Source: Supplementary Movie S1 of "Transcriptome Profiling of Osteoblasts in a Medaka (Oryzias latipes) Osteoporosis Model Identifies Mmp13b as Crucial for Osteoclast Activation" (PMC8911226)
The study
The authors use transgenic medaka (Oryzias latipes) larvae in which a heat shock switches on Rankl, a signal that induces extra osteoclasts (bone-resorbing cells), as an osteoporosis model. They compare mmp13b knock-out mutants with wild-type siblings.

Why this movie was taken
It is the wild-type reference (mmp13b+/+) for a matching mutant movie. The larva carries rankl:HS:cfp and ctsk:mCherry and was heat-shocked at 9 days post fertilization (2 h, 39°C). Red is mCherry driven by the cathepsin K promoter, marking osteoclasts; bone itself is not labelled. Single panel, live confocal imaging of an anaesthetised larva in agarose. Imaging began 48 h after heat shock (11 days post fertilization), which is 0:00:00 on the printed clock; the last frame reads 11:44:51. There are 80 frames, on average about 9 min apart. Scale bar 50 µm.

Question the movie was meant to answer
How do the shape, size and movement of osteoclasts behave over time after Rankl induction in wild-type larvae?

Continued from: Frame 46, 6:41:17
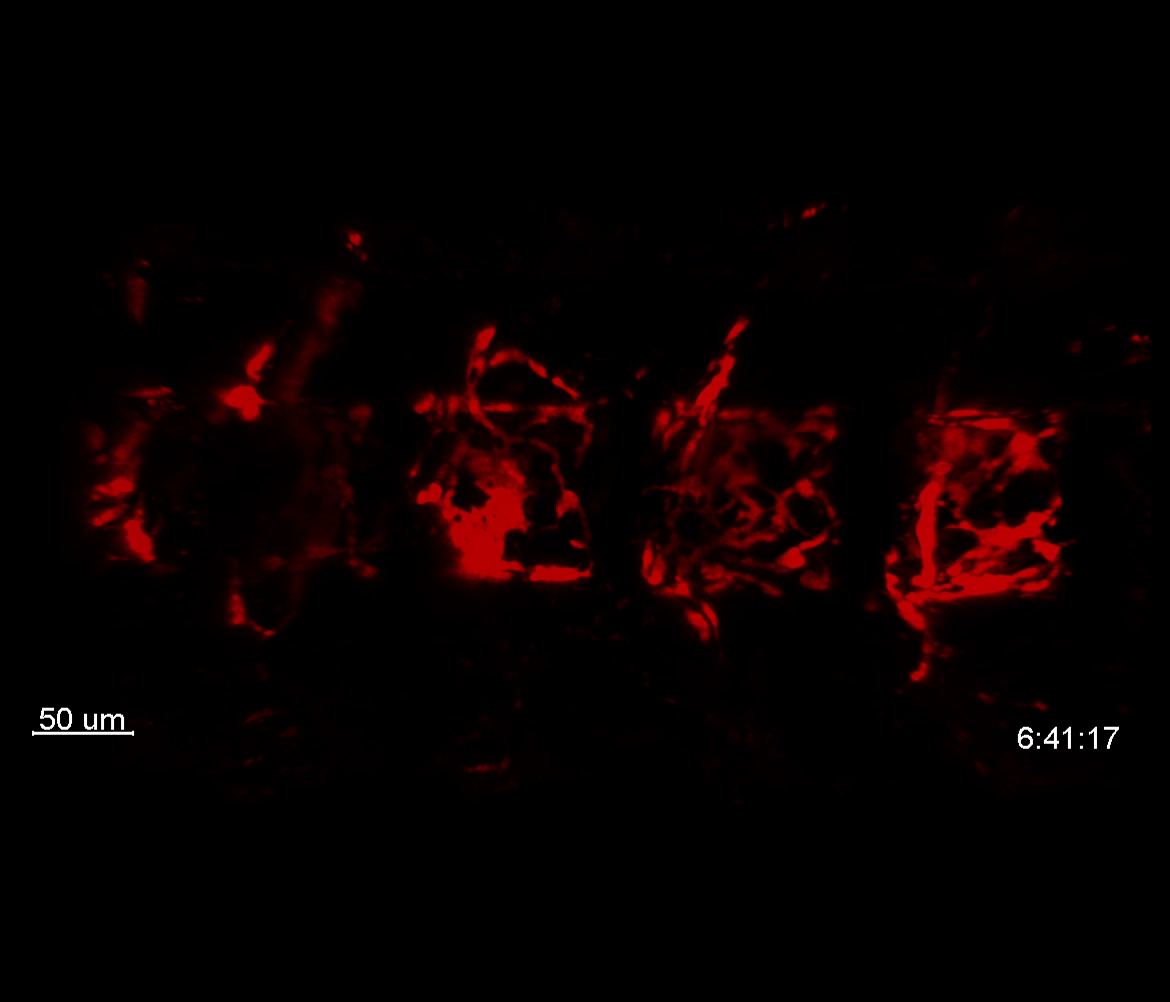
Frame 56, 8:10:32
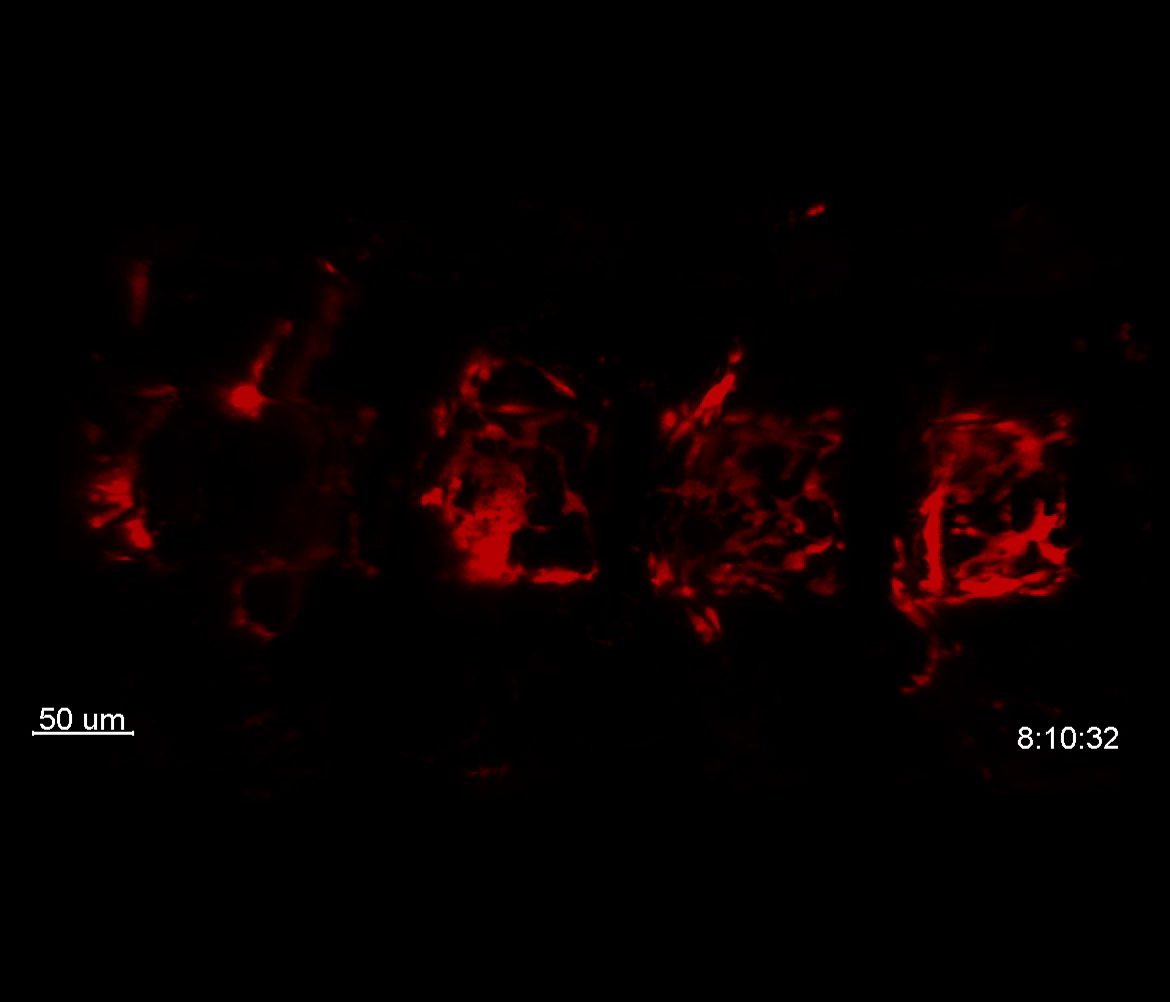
The osteoclasts are again pooling and spreading cell material within fixed territories, reversing several changes from the last interval. On the most heavily covered vertebral body, the branched cell that had thinned into an open network thickens from about 7:08 into a broad, lobed band, while its limb toward the upright column shrinks to beads by 7:43. Cytoplasm drawn from that limb into the band, through actomyosin contraction, would fit; touching cells overlapping could look similar. The column itself barely changes. On the ventral arch, the knob frays again into thin processes.

On the next vertebra, the neural-arch spindle stays put while its tip pulls back by about 12 µm, mostly after 7:52. Beyond it, on the arch above the second large mass, the elongated cell empties into a faint thread between 6:41 and 7:26, while the mass stays anchored; the loop dorsal to it loses its continuity late. The far neural-arch limb reaches outward by about 10 µm and appears rejoined to its rounder base.

The whole preparation loses about a fifth of its signal over this interval, probably through bleaching or defocus. That could exaggerate thinning and gaps, so it does not show falling ctsk expression.

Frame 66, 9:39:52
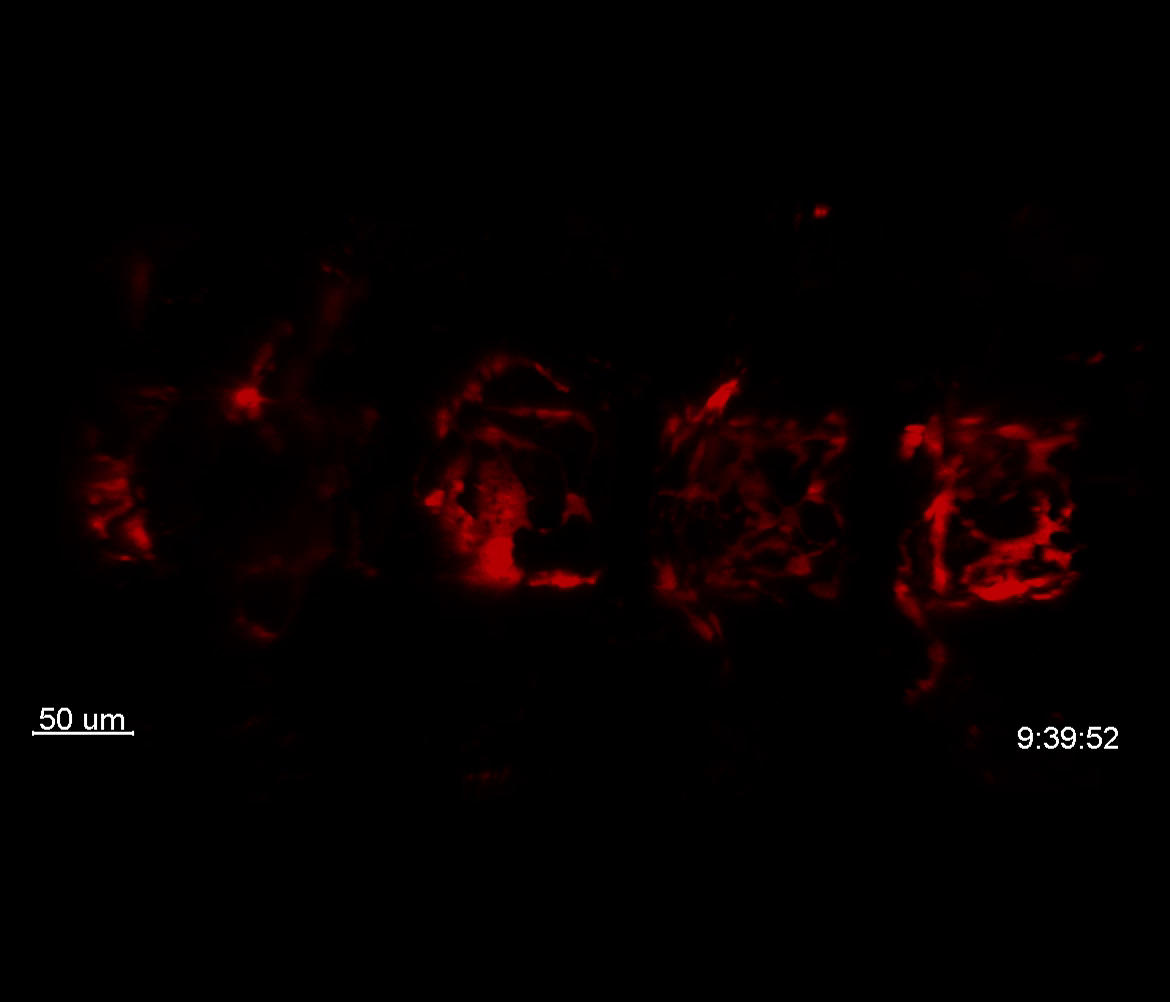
The osteoclasts on the most heavily covered vertebra are now building up its previously sparse dorsal corner. Above the upright column, a faint lobe and connecting patches appear by 8:55; then a bright, compact body about 10 µm across appears beside them between 9:22 and 9:39, as the column thins. Cytoplasm pushed up from the column by actomyosin contraction could explain this, but so could a cell arriving from another depth, since no path is visible. Nearby, the upper body briefly curls into an arc around 8:37, then disperses. The broad band opens into strands with gaps, again reversing its consolidation, and the ventral-arch process draws in its side branch.

On the next vertebra, the neural-arch spindle stays put while the bright bead at its tip breaks up and draws in by roughly another 10 µm, mostly between 8:37 and 9:04. The second large mass remains anchored, and the loop dorsal to it regains continuity as a thin arc. Other cells look dimmer, which slight defocus or bleaching could explain.

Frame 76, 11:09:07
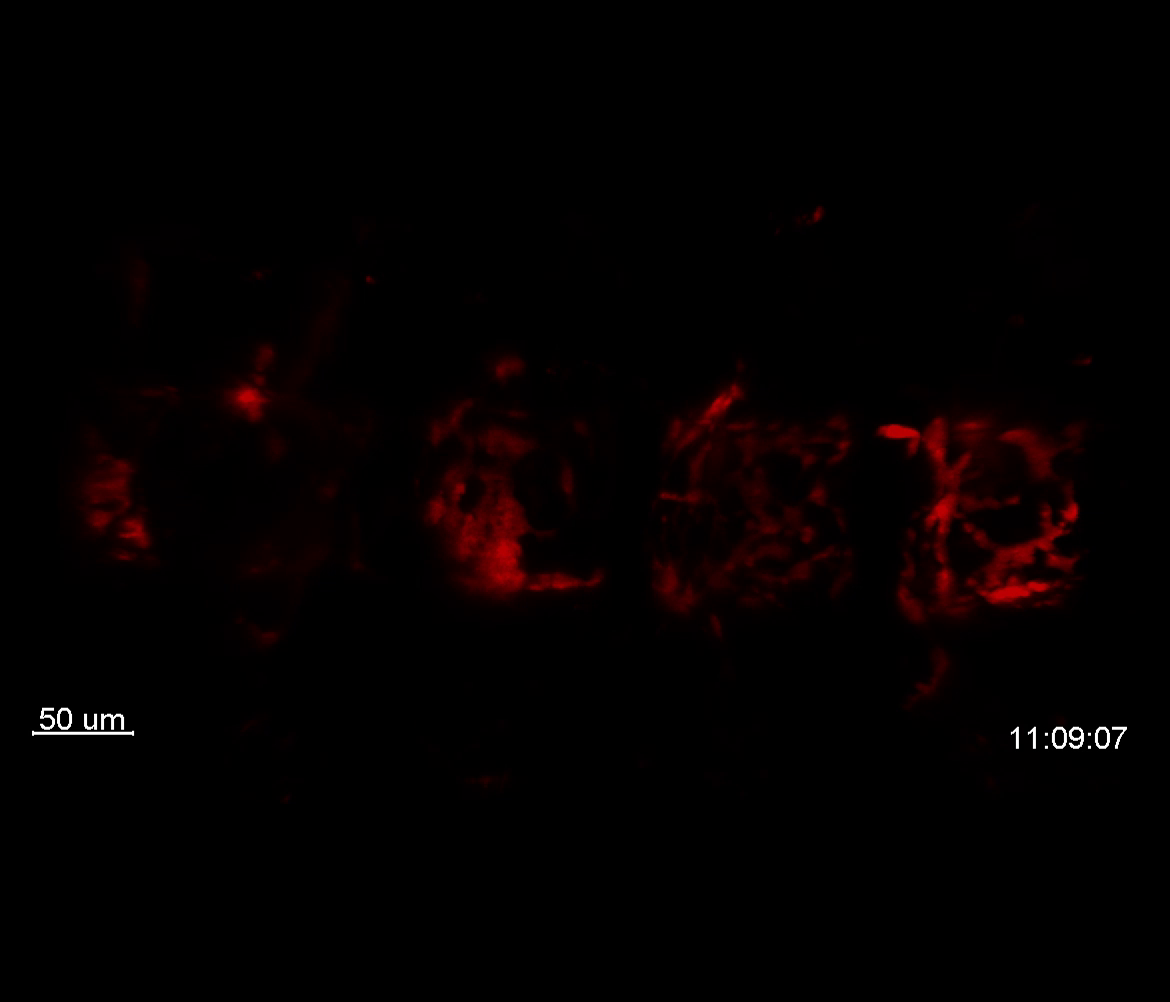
An osteoclast on the most heavily covered vertebra now leaves its crowded edge and probes the intervertebral gap. The compact body at the dorsal corner elongates to about 20 µm by 9:57, pushing its tip roughly 15 µm outward by 10:06. It shortens by 10:24, separating from the upright column, then stretches out again. At 10:51 its tip, now almost 30 µm out, nearly meets the neighbouring vertebra and trails a thin tail, but by 11:09 it has pulled back about 15 µm. Such extend-and-contract cycles suggest actin-driven protrusion and actomyosin contraction with changing adhesion. Its independent movement makes a separate motile cell more likely than cytoplasm pushed from the column, my earlier alternative. It is the clearest excursion toward another vertebra so far, though not a completed transfer.

Meanwhile the column extends side branches, and the thin strand between it and the ventral mass beads and thickens by turns. Next door, the neural-arch spindle spreads into a longer, thinner strand. Above the second large mass, which stays anchored, the dorsal loop comes apart: its far limb is lost between 10:15 and 10:33, and by 11:09 the rest has condensed into a compact body, detached from the vertebral body below. Retraction fits this, because the body gathers as the limb goes; defocus alone would not move material.

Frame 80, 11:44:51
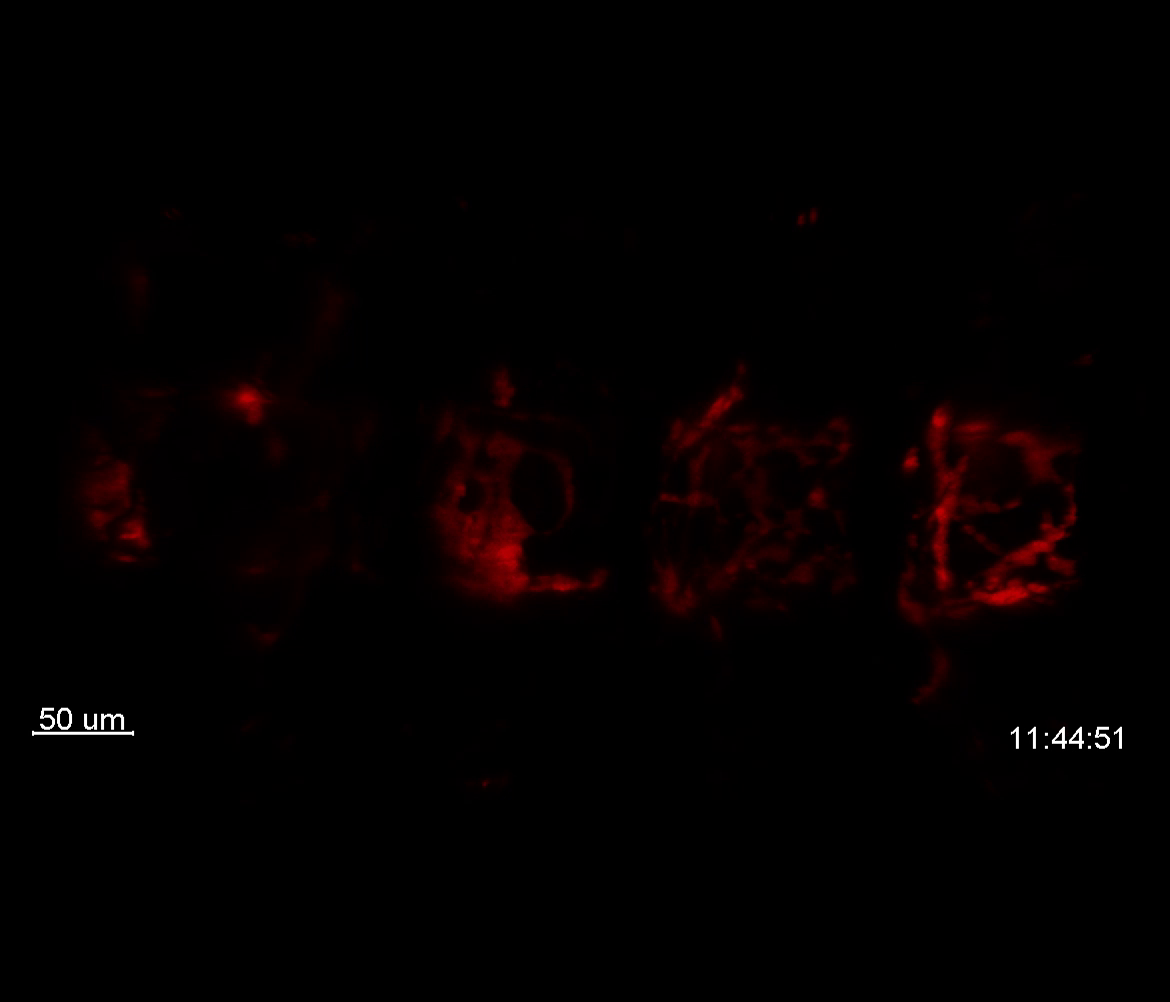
The motile osteoclast has abandoned its excursion and settled back against its own vertebra. By 11:18 it bends into a V as its outer tip withdraws. By 11:26 it lies lengthwise along the vertebral edge, then shrinks to a small, dimmer body about 10 µm from where it began, mostly ventral to it. Loss of adhesion at the tip, followed by contraction toward a new hold on the bone, would explain this turn. Part of the cell may also have slipped out of focus, so the shrinkage is not evidence of death or fusion.

Beside it, the column slims and extends dorsally by roughly 5 µm, while its beaded strand becomes an almost continuous line to the ventral mass.

The second large mass remains anchored. Its dorsal loop does not re-form and stays a compact body above the vertebra. Lower down, on the vertebral body itself, the side cell that had been a short spindle stretches into a thin arc by 11:36, joining the tissue above to the mass below around a smooth, cell-free oval of about 25 by 37 µm. Contacts here are thus still being made as others are lost. Over nearly 12 hours, these wild-type osteoclasts reshaped constantly, yet no cell could be followed to another vertebra.

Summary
Rankl drives macrophage-lineage precursors to become osteoclasts, which attach to bone and secrete acid and cathepsin K. At 0:00, two days after induction, ctsk-reporter-positive cells already cover vertebral bodies and arches, as branched masses and smaller cells. Smaller cells reshape within minutes: a thin process fills out by 0:17, a cell's bulk moves about 10 µm in nine minutes by 0:44, and contacts appear and dissolve by 2:13. Such changes probably reflect actin-driven protrusion, actomyosin contraction and changing adhesion.

The larger masses persist longer but are not static. The ventral-arch mass frays around 3:42, and by 9:39 only slender strands remain on that arch, so its anchorage was not permanent. The second large mass keeps its place to the end, but the loop dorsal to it comes apart and condenses into a compact body by 11:09. A neural-arch process extends, beads, gathers into a spindle by 6:41 and spreads again by 11:09. From 9:57 to 10:51 one cell probes an intervertebral gap, then withdraws. Signal dims steadily after about 6:00. On the most heavily covered vertebra it fades without blurring, which suggests bleaching; the others also blur, so defocus adds to it. The dimming does not show osteoclast loss.

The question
The movie answers partly. Shape is clearest: wild-type osteoclasts switch between compact, spindle-shaped, branched and strand-like forms (0:00, 2:13, 5:11). Movement is mostly local, with processes shifting about 10–15 µm and frequent reversals; the excursion at 9:57–11:09, reaching almost 30 µm, is the longest seen toward a neighbour, and no transfer between vertebrae could be followed. This fits earlier medaka work, in which cells become less motile and confined to bone matrix once they express ctsk [PMC7657398]. Size is answered least well: contiguous masses exceed 50 µm and compact bodies measure about 10 µm, but touching cells cannot be separated, and dimming and depth alter apparent size. Resorption is not shown. In the paper's second movie, presumably the mutant, many cells become separate rounded bodies after about 7 h, unlike the branched networks that persist here; one larva each cannot establish an effect of losing Mmp13b.

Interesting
First, osteoclast networks join and separate repeatedly (2:13, 4:09–4:18, 11:36). This could reflect transient contact, or fusion and fission, as reported for mouse osteoclasts that split into osteomorphs [PMC7938889]; fusion of induced medaka osteoclasts has also been reported at a similar stage [PMC7657398]. I am confident of the remodelling, not of cytoplasmic exchange. Photoconverting one cell, with membrane and nuclear labels, would test it.

Second, the intervertebral gaps stay nearly empty, and the probing cell turns back (10:51–11:26). Their macrophage precursors also avoid the unmineralised discs in this model [PMC7657398]. Lack of mineral, or a local repulsive cue, could confine osteoclasts. The confinement is clear over 12 hours; the cause is a guess, from one excursion. Mineral staining, longer imaging and laser ablation of intervertebral cells could test it.

Third, the second large mass ends beside smooth, cell-free ovals, the larger about 25 by 37 µm and closed off when a side cell stretches into an arc by 11:36. A side strand had bounded much the same area at 2:13, so cells may be tracing a fixed feature: a resorbed patch, since induced larvae can have large unmineralised cavities in their vertebral bodies [PMC4770141], or unlabelled neighbours such as osteoblasts. Confidence is low, because late defocus matters. Repeated mineral labelling with an osteoblast reporter would distinguish these.

